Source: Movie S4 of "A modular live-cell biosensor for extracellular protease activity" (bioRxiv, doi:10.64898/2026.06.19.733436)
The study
The authors build a genetically encoded biosensor for extracellular proteases, spanning the plasma membrane of cultured human HEK293T cells, and test how its parts affect its behaviour.

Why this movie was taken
It compares versions differing in their transmembrane domain. Each has mEGFP outside the cell, a TEV protease cut site, a 20-amino-acid flexible linker, the transmembrane domain, and FusionRed (FR) with an added nuclear localisation signal inside the cell. mEGFP reports the extracellular part and FR the intracellular part. NRG, Notch and APP domains come from known substrates of the intramembrane protease γ-secretase; CD28 is a non-substrate control. Four labelled blocks: NRG top left, Notch top right, APP bottom left, CD28 bottom right. Each shows overlay (mEGFP cyan, FR magenta), mEGFP alone and FR alone (both grey). Recombinant TEV protease (20 U) is added at time 0. Spinning-disk confocal; the printed clock runs from -10 to 98 min over 55 frames, about 2 min apart. Scale bars 10 µm.

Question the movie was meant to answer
Where are mEGFP and FR in cells carrying each version before protease addition, and does either signal change afterwards, and when?

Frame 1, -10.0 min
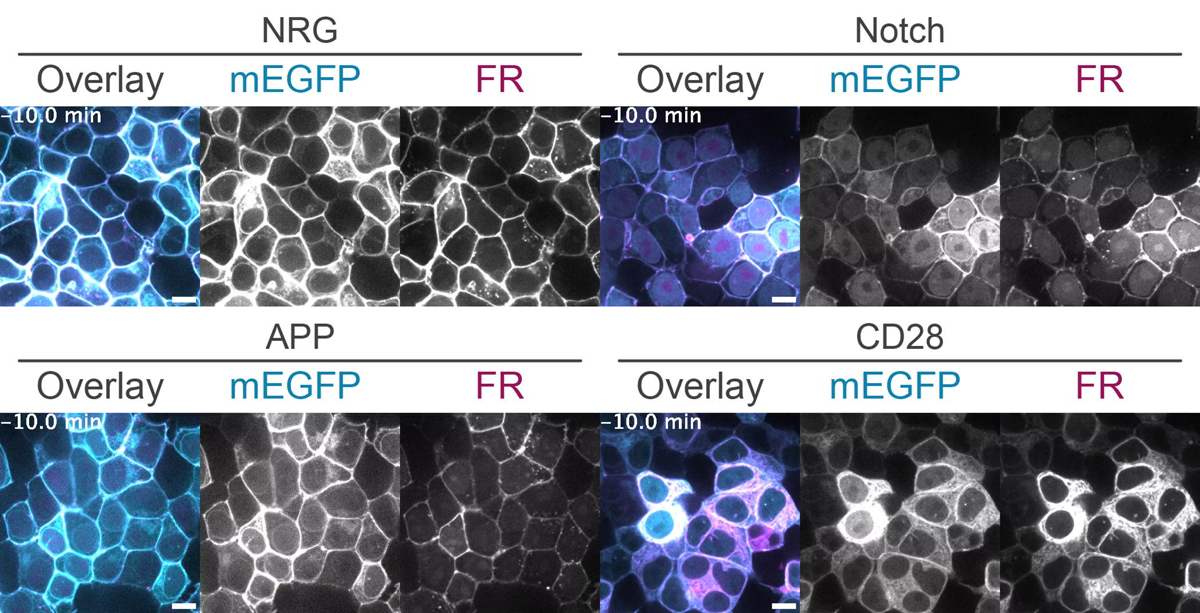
Each HEK293T cell makes a single-pass sensor that should travel through the ER and Golgi to the plasma membrane, displaying mEGFP and the TEV site outside and holding FR with its nuclear localisation signal (NLS) inside. TEV should cut off the mEGFP ectodomain. From other work, γ-secretase prefers substrates with short ectodomain stubs, so shedding could license a second cut within the membrane, freeing FR for nuclear import. CD28, a non-substrate, should shed mEGFP but keep FR tethered.

No protease is present yet, and the transmembrane domain already governs where the sensor sits. NRG cells carry both reporters strongly at their borders, with mEGFP also around nuclei, probably in ER, and FR-free nuclei: an intact, tethered pool. APP cells resemble them, but their FR is weaker and faintly fills the interior. Notch cells have thin borders and much diffuse signal, and their nuclei already hold both reporters, with FR in the probable nucleoli and mEGFP left out of them. The mEGFP there points to sensor that never inserted properly, though some cleavage without TEV could add FR. CD28 cells hold most sensor in a reticular cytoplasmic pool, probably ER, around FR-dark nuclei, so less may be exposed to external protease; nuclei of the two brightest cells also contain mEGFP. Expression varies between cells, so each cell's own change will be more telling than brightness across blocks.

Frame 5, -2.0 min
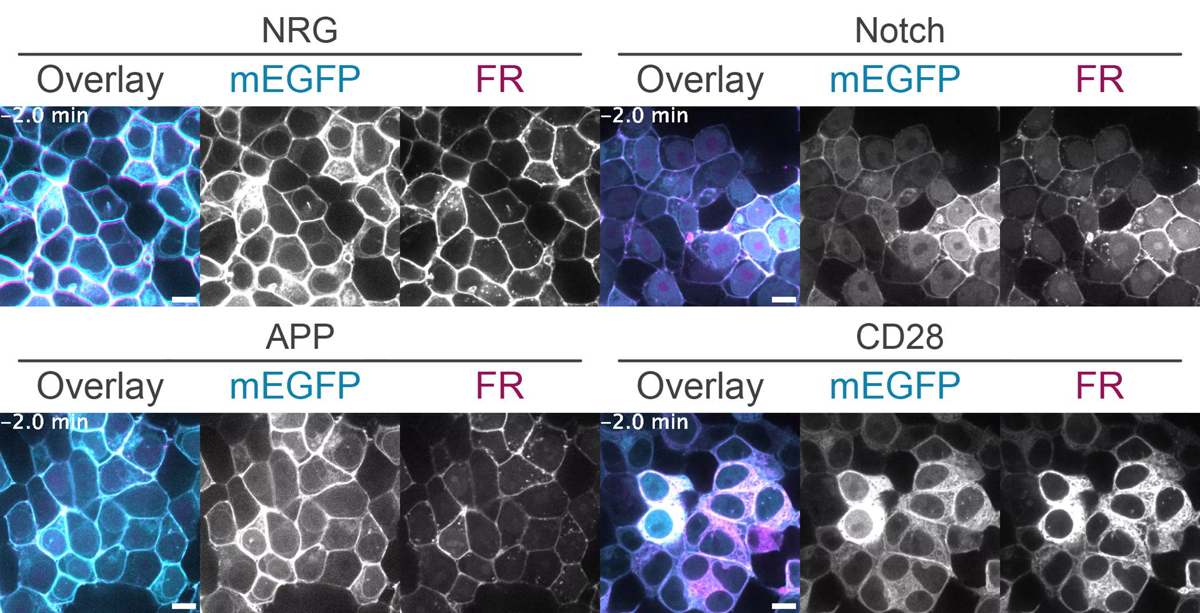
The sensor is at or near steady state in all four cell populations: over eight minutes without protease, neither reporter moves to a new compartment. NRG cells keep mEGFP and FR together at their borders with FR-dark nuclei, so there is little sign of spontaneous release. The fringes where the two reporters seem to part at NRG borders come and go between frames and are channel misalignment, not shedding. APP cells likewise keep their border pool and faint interior FR, Notch nuclei hold their FR without visibly gaining more, and CD28 cells retain their reticular pool around FR-dark nuclei.

What does move is membrane traffic. Small FR puncta shift within NRG and APP cells, some with little matching mEGFP. These are probably endosomes or lysosomes taking up sensor, where acidity dims mEGFP more than FR, although prior ectodomain loss would look similar. This stable baseline means that a sustained border loss of mEGFP or nuclear gain of FR after TEV addition can be read against it.

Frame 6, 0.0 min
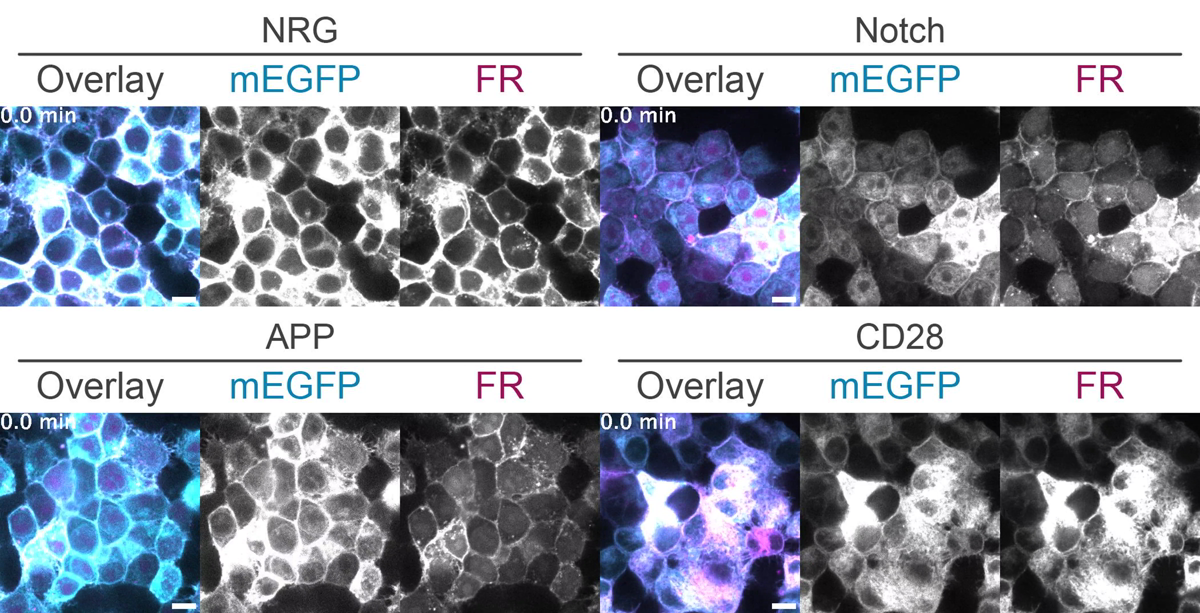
TEV has only just reached the cells, and the sensor shows no sign of being cut yet. mEGFP still lines the borders of NRG and APP cells, and both reporters look brighter together in most cells. Shedding would instead lower mEGFP while sparing FR. New synthesis could not do this in two minutes in all four populations, so the jump most likely reflects a focal plane shifted toward the coverslip during protease addition.

That lower plane cuts through the spread cell bases. Spiky edges, probably filopodia or retraction fibres, carry sensor in APP and Notch cells, so plasma membrane beyond the cell-cell borders also holds it. In CD28 cells the reticular pool, probably basal ER, spreads over and under the nuclei, whose clear parts stay FR-dark. APP and Notch nuclei look somewhat richer in FR, but I would not call this release while the plane differs. Later changes are best judged against this frame and those following it.

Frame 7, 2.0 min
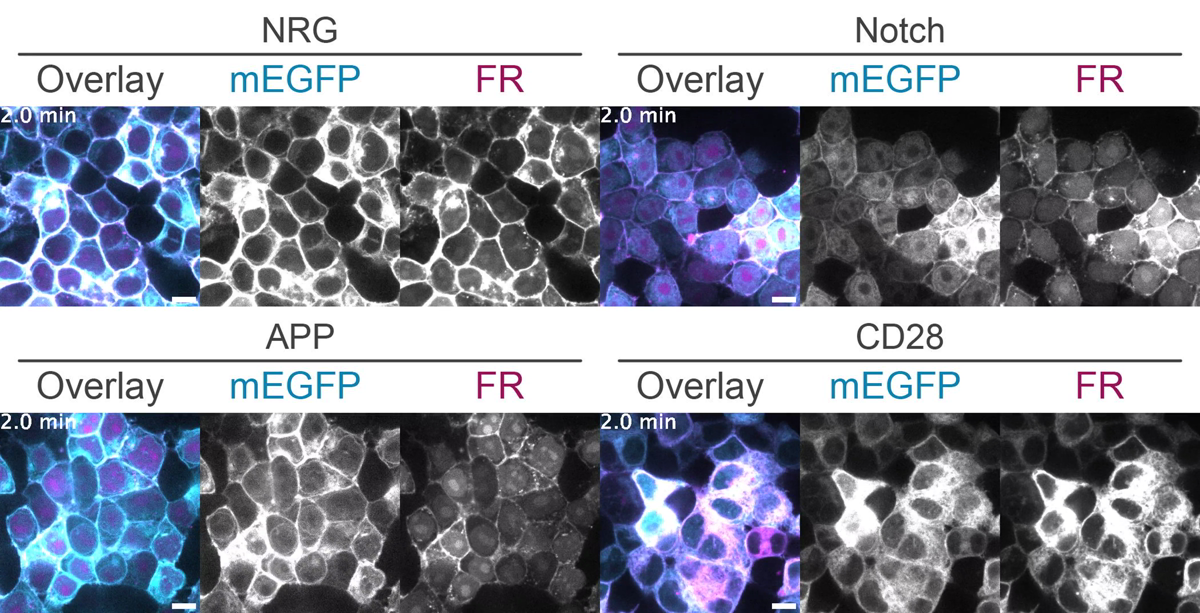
FR release has probably begun within two minutes of TEV addition, before most mEGFP is gone. The spiky basal edges of APP cells give way to smooth outlines and CD28 nuclei become clearer, so focus has largely risen back to mid-cell height, supporting the earlier reading of a plane shift. Yet FR in NRG nuclei stays about half above its starting level, while mEGFP measured in the same nuclei has already returned to its starting level, so sectioning alone does not explain the difference.

APP nuclei are further on: FR is nearly twice baseline with mEGFP unchanged, and bright spots inside are probably nucleoli, where basic NLS-bearing proteins often collect. APP borders are already losing FR. NRG and APP borders still carry mEGFP, so only part of the surface sensor has been cut. FR leaving together with mEGFP would not argue against shedding, because prompt γ-secretase cutting of each stub would remove both.

Notch nuclei remain FR-positive, but both reporters are still raised there, so a gain cannot be separated from focus. CD28 nuclei are returning to FR-dark, as expected if FR is still tethered.

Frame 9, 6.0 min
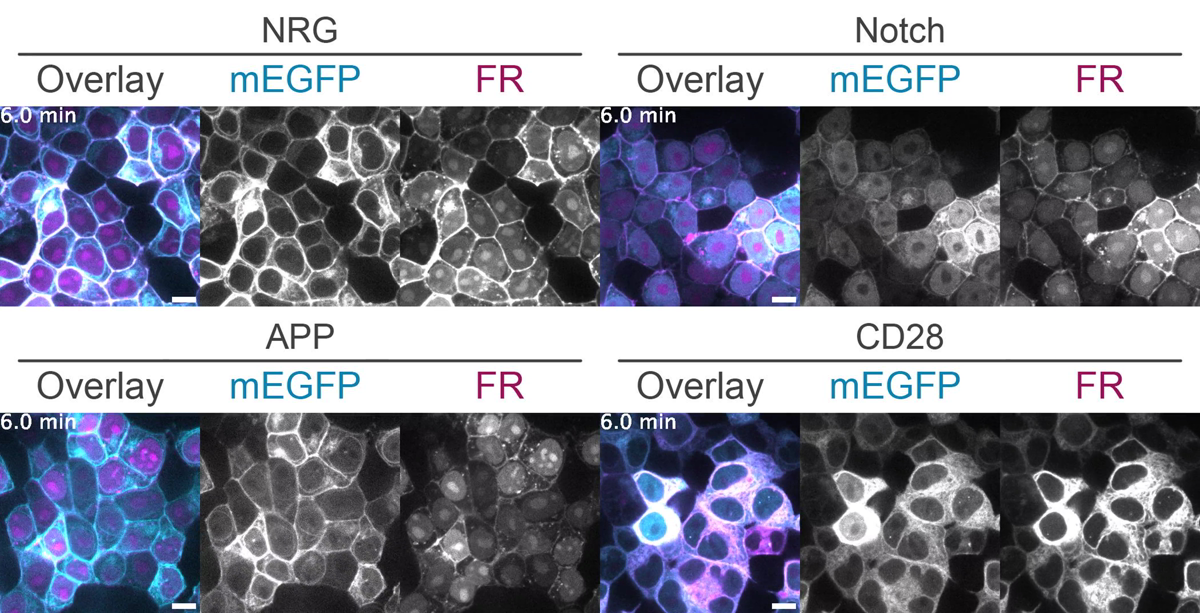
FR is being released from the membrane and imported into nuclei rapidly in NRG cells. Nuclear FR, up by about half at 2 min, reaches roughly twice its starting level by 6 min, about half of the rise needed to reach its eventual plateau, with bright spots that are probably nucleoli, while border FR weakens. mEGFP does not enter these nuclei, so a focus shift cannot explain the gain. APP nuclei are faster but smaller responders: by about 4 min most are near a plateau at twice baseline, as their borders lose FR, and only the brightest keep rising.

mEGFP dims along NRG and APP borders but persists, while FR leaves at least as fast, so γ-secretase probably cuts stubs soon after shedding. Some sensor is probably uncut, and shed ectodomain may linger in narrow intercellular clefts. Import can reveal partial cleavage early because it concentrates freed FR in a dark compartment.

Notch borders are also losing mEGFP, and nuclear FR is modestly above baseline with brighter nucleoli although nuclear mEGFP is back at baseline, suggesting a small release. CD28 nuclei stay FR-dark, consistent with shedding followed by γ-secretase cleavage in the substrates, although CD28's large internal pool also limits TEV access and no inhibitor tests this here.

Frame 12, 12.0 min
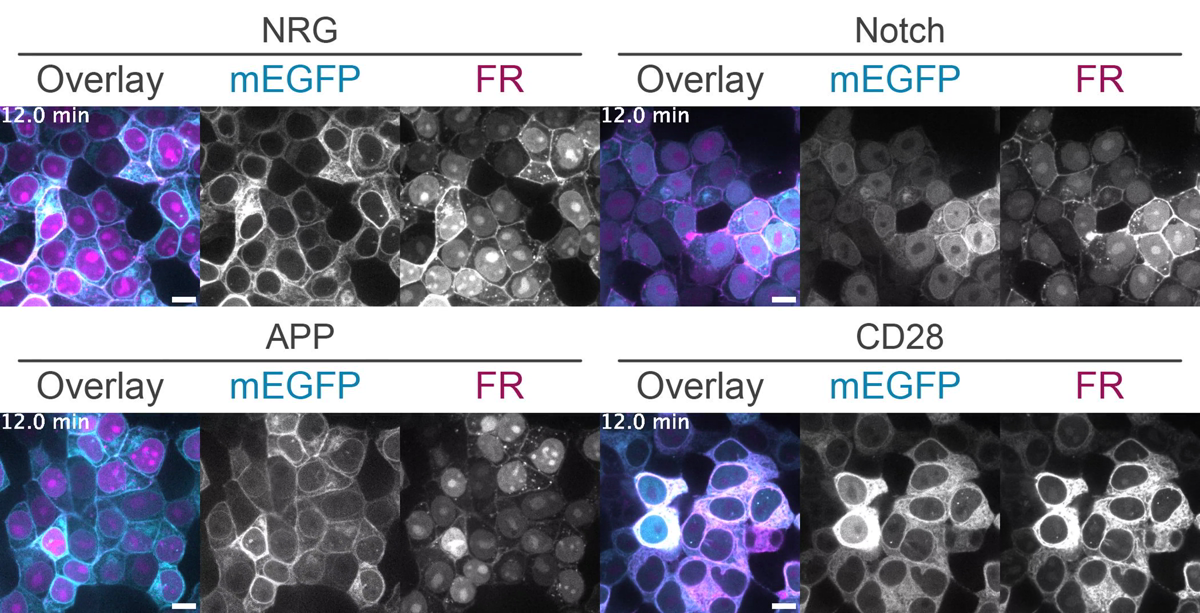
FR import into NRG nuclei is now well advanced, at roughly four-fifths of its eventual gain: nuclei and probable nucleoli brighten while border FR falls, so tethered sensor is being converted into a soluble nuclear pool. Most APP nuclei barely change over these six minutes, although the brightest still gain, and their borders are nearly FR-free.

mEGFP keeps fading from NRG and APP borders, showing ectodomain loss more clearly than at 6 min. What remains increasingly outlines nuclear envelopes and reticular cytoplasm, probably ER sensor that external TEV cannot reach. It may resupply the surface, but only at the pace of secretion.

Notch cells now separate the two cuts. mEGFP disappears from their borders, including in the brightest cluster, while FR still draws sharp outlines there and nuclear mEGFP is almost steady. General dimming cannot explain that, so TEV has probably shed the ectodomain and left stubs awaiting γ-secretase. Nuclear FR is about a third above its start, so some stubs may already be cut.

CD28 nuclei stay much darker than their cytoplasm and the reticular pool persists. Faint FR spots, probably nucleoli, nevertheless begin to show in several of them without matching mEGFP, suggesting that a little FR is released. Shedding at CD28 borders is hard to judge beside the bright pool.

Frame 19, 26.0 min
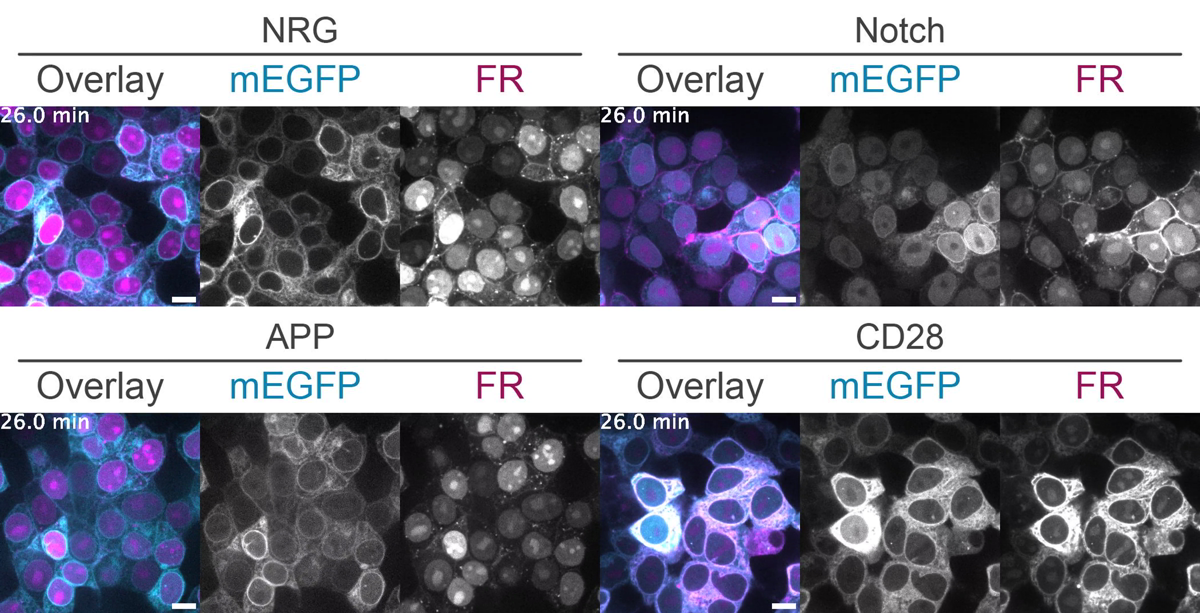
NRG cells have now moved most of their surface FR into nuclei. Border FR nearly disappears, and nuclear FR reaches a plateau by about 18-20 min, as expected when the cleavable surface pool runs low. mEGFP has largely left NRG and APP borders, leaving nuclear envelopes and reticular cytoplasm, which strengthens the reading of a protected ER pool. APP nuclei change little further, so their smaller surface supply was probably processed earlier.

Notch cells are slower at the second cut. Their brightest cluster keeps sharp, mEGFP-free FR borders, while FR at the borders of dimmer cells is now fading. Nuclear FR is about a third above its start with no matching rise in nuclear mEGFP, so γ-secretase is probably clearing stubs slowly. The mEGFP still in these nuclei favours uninserted sensor, carried in by its NLS, for at least part of the starting signal.

CD28 nuclei remain dark beside their cytoplasm but are no longer unchanged: FR is roughly 30% above its starting level and marks probable nucleoli across many cells, while nuclear mEGFP is slightly lower than before TEV. A small pool of FR has therefore been freed and imported. It could come from limited membrane cleavage or from another breakdown route; most FR stays tethered.

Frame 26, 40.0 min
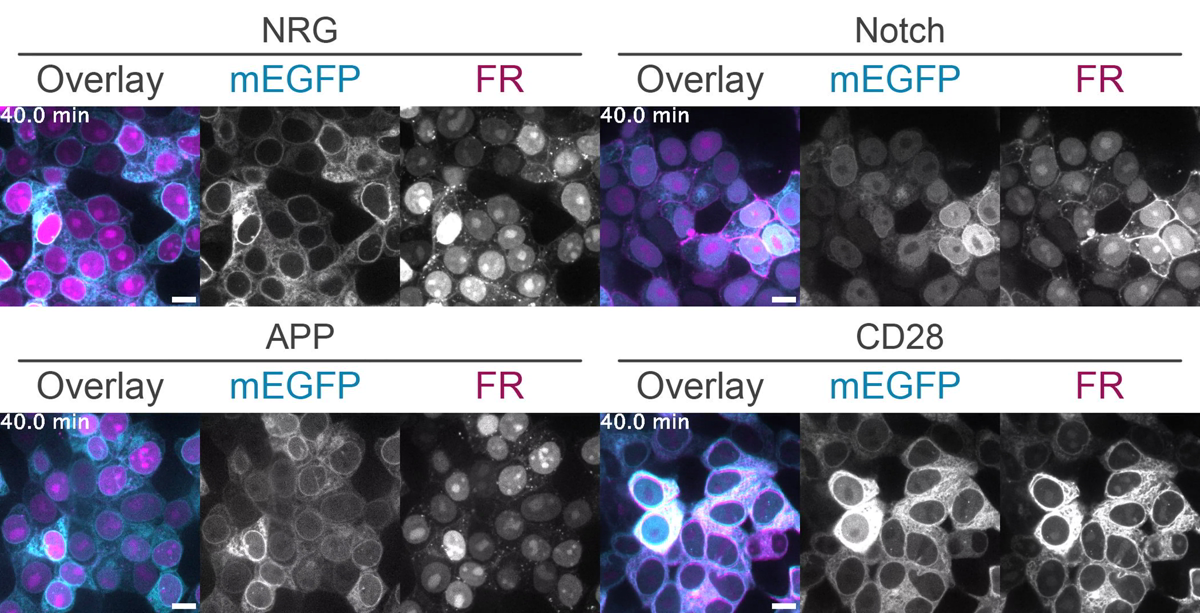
The NRG and APP systems have passed from rapid FR release to a slow tail. NRG nuclei stay brightly FR-filled without a clear further rise, and most APP nuclei also hold level, so import now roughly balances any loss or bleaching. mEGFP persists around NRG and APP nuclei and in their cytoplasm, yet FR barely reappears at the borders. New sensor is therefore probably reaching the surface slowly, being cut on arrival, or both. Remaining FR puncta shift about, and may be endosomes or lysosomes holding stubs or older sensor.

Notch cells still change: border FR thins and breaks up in the dimmer cells but stays strong in the bright cluster. Their nuclear FR keeps creeping up, to about one and a half times its start, with nucleoli growing brighter while nuclear mEGFP stays flat. Slow γ-secretase clearing of stubs fits both changes, and endocytosis alone would not fill nuclei.

CD28 nuclei have gained no more FR, and the faint nucleolar FR persists in many of them, so the small release has stopped or is balanced by loss. Most FR remains in the reticular pool after 40 minutes with TEV. The newly parted reporter edges there are channel misalignment, not shedding.

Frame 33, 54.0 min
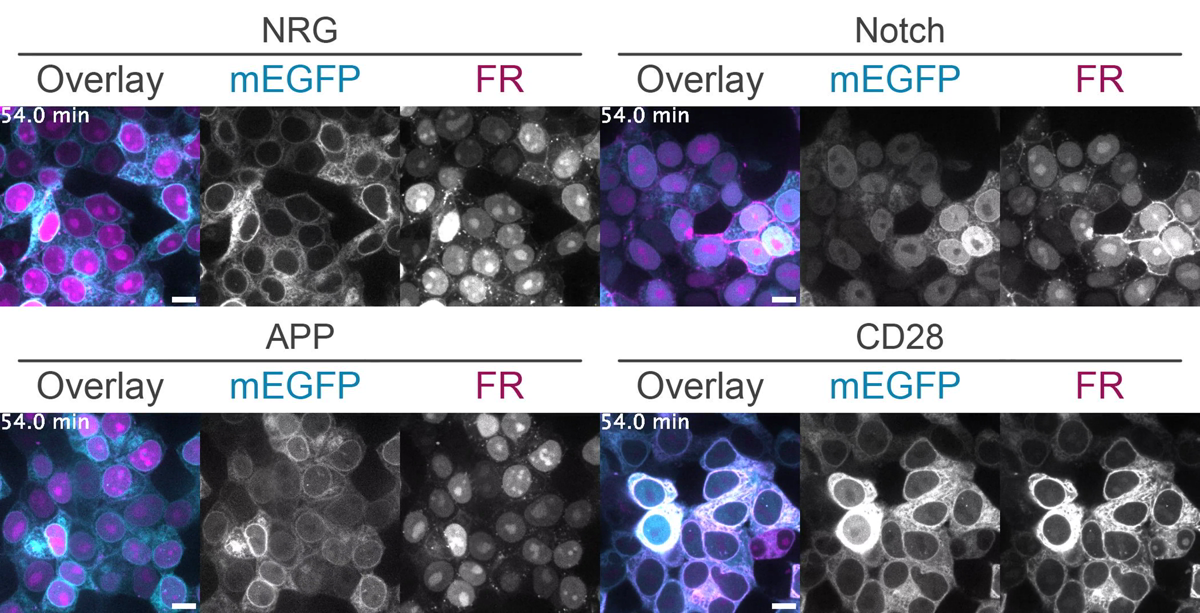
The slow tail continues in NRG and APP cells. Their nuclei keep their FR, including in probable nucleoli, with no sustained rise, while their borders stay nearly FR-free and perinuclear mEGFP persists. The freed FR is therefore retained in nuclei, and any sensor newly reaching the surface does not accumulate intact. One NRG nucleus becomes notched without losing FR, so its shape changes but its import pool does not.

Notch cells still hold FR without matching mEGFP on the borders of the bright cluster and along a thin process spanning a gap. Shed stubs persisting nearly an hour suggest that γ-secretase cutting is slow or limited there. It has not stopped, because Notch nuclear FR continues to edge up without mEGFP.

In most CD28 nuclei the faint nucleolar FR is now fading, so the small early release is not being renewed, and their edges realign, confirming the misregistration. One small CD28 cell, FR-rich and mEGFP-poor since before TEV, develops FR spots inside two mEGFP-dark, nucleus-like bodies, probably nucleoli. It seems to import some FR late, through cleavage, damage or sensor breakdown.

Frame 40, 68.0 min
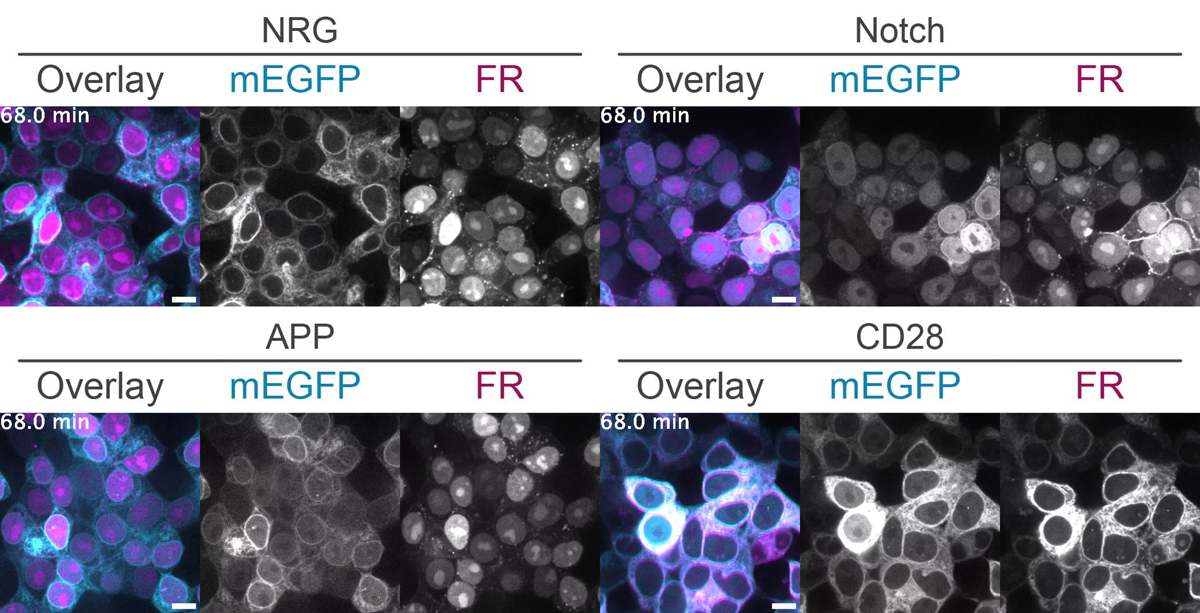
The bulk sensor redistribution stays in its slow tail, and the clearest change now is one NRG cell entering mitosis. By 60 min its nuclear FR turns grainy around a single bright body, probably the last nucleolus, as chromatin condensing would produce. That body is gone by 66 min, while mEGFP-bearing membrane gathers beside the nucleus and pushes into it. By 68 min FR is almost as bright over the surrounding cytoplasm as in the shrinking mEGFP-dark centre, so the nuclear envelope is probably opening. Dispersal of imported FR in this cell is not a reversal of γ-secretase release. Most other NRG and APP nuclei hold their FR with no sustained rise, and their borders stay nearly FR-free.

The brightest Notch nucleus stays in interphase. Its central mEGFP-dark body is bright in FR and was there before TEV, so it is a nucleolus, and an FR-poor rim of cytoplasm still separates the nucleus from the FR-lined border. Border FR and the thin process persist in that cluster while nuclear FR rises a little more, consistent with slow stub clearance by cleavage.

In CD28 nuclei the faint early FR continues to decline; their newly parted edges are misregistration again.

